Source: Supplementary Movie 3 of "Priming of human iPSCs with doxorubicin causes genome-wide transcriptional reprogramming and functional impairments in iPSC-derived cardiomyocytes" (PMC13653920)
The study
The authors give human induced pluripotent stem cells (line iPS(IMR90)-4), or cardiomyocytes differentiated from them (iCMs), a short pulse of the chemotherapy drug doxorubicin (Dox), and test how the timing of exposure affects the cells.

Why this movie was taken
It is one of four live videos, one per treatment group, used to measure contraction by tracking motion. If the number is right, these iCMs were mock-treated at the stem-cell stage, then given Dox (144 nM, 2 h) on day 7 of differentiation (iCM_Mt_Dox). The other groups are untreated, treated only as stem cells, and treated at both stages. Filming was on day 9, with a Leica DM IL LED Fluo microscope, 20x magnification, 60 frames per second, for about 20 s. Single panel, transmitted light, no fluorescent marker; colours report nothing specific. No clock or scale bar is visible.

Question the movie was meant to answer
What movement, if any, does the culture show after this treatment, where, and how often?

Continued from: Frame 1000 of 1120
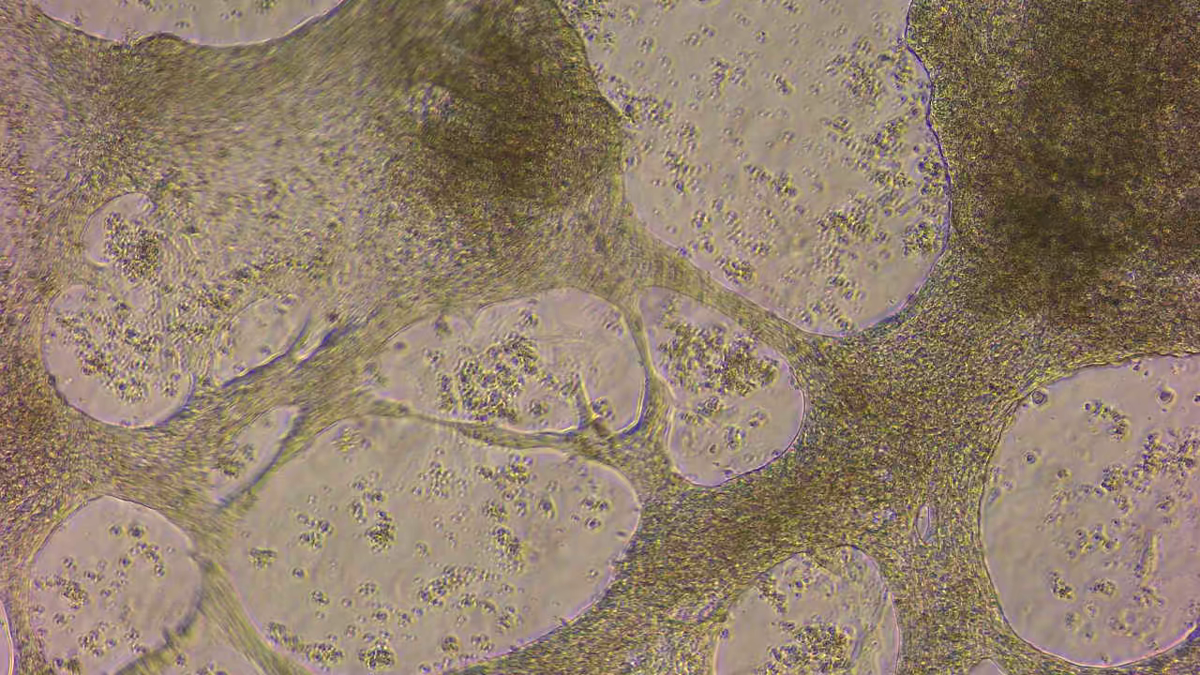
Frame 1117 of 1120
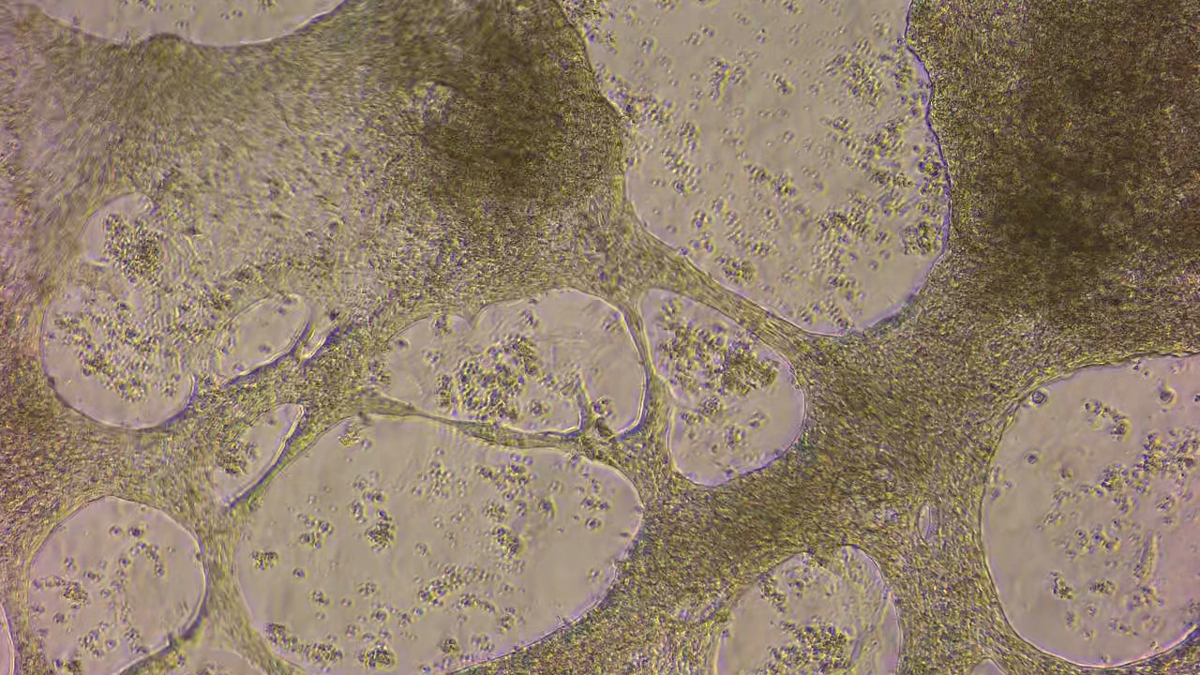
The culture completes its last full beats with every region taking part. The broad right-hand junction sweeps outward near frames 1011 and 1067, is streaking through 1075 to 1090, lies past rest at 1097 and settles by 1110. The upper-left tissue slides upward after both sweeps, with its usual lag of about 0.6 to 0.7 s, and is still lifted at the end, so only the right side has come near rest. From the first sweep to this one there are 20, averaging 0.92 s, or 65 per minute.

The upper-left tissue smears twice in the last beat. The first smear, with the sweep at 1067 to 1077, is its descent from the previous beat's slide: it starts fully lifted and ends near rest, whereas it stayed sharp through sweeps that followed a missed beat. The second, at 1103 to 1110, is its new upward slide, and the strand below the large upper opening moves with it while the junction is nearly still. This fits local shortening on the left after delayed conduction.

The network remains intact. If the inferred treatment is right, the doxorubicin pulse did not abolish beating, but subtler effects need the other groups.

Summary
This tissue is a connected network of dense masses and aligned bridges, probably containing cardiomyocytes that beat spontaneously. The broad right-hand junction sweeps outward 20 times, from about 0.1 s to 17.8 s. The 19 intervals average 0.92 s, or 65 per minute. They shorten over the first four beats from about 1.2 to 0.8 s, then stay between about 0.8 and 1.1 s.

In each beat the junction sweeps outward, stretching the opening beside it, then returns past rest. The left-hand bridges pull leftward about 0.3 to 0.6 s after the sweep begins, and the upper-left tissue slides upward after about 0.5 to 0.8 s. In three beats, after the sweeps near frames 533, 685 and 911, the upper-left tissue does not slide at all, while the junction and bridges move normally. Its slide is therefore its own contraction, not drag, and excitation probably failed to reach it. Calcium-triggered shortening and gap-junction conduction are the likely mechanism, but neither is visible here. Sweep extent stays similar, and openings and cords persist without visible tearing.

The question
The culture shows sustained, spontaneous beating across most of the connected tissue. Movement is strongest in the right-hand junction (20 of 20 beats), later in the left-hand bridges, and latest in the upper-left tissue (17 of 20). The far-left tissue moves less, and the dense right-hand mass hardly at all. Debris on bare substrate stays put, which excludes stage drift.

The movie answers this part clearly. Frames 1 and 39 show rest and inward displacement, frames 63 and 733 the upper-left tissue lifted and, after a missed beat, at rest. It only partly addresses treatment: if the group is as inferred, beating survives doxorubicin. The companion movie that is probably the untreated group beats faster and more evenly, about 80 per minute, and the one probably treated only as stem cells at about 62. These are single fields, so the differences cannot be assigned to the drug.

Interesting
The upper-left tissue responds late and sometimes not at all. I am confident of the missed beats. Each began while that tissue was still fully lifted from the beat before, so its cells may have been refractory, but some beats that began in the same state were followed. A narrow path feeding a large mass can also fail, because too little current reaches too many cells (PMC4217357). Voltage imaging, pacing at several rates, and cutting or widening a bridge would separate these. Whether doxorubicin contributes needs counts of missed beats in all groups.

Beat intervals are uneven. The early shortening is real: at successive sweeps the upper-left tissue has had less and less time to return to rest. It could reflect settling after handling, warming or an immature pacemaker. Distinct images arrive only about every 0.13 s and some may be missing, so the smaller variations are uncertain. Longer, time-stamped recordings at controlled temperature would test it.

The narrow strands hold aligned cells between smooth, concave openings and survive repeated loading. Tension may have shaped this network and could channel conduction. I am fairly sure of tension, but its origin is a guess. Laser-cutting a strand, staining sarcomeres and connexin 43, and filming the openings as they form would test this.

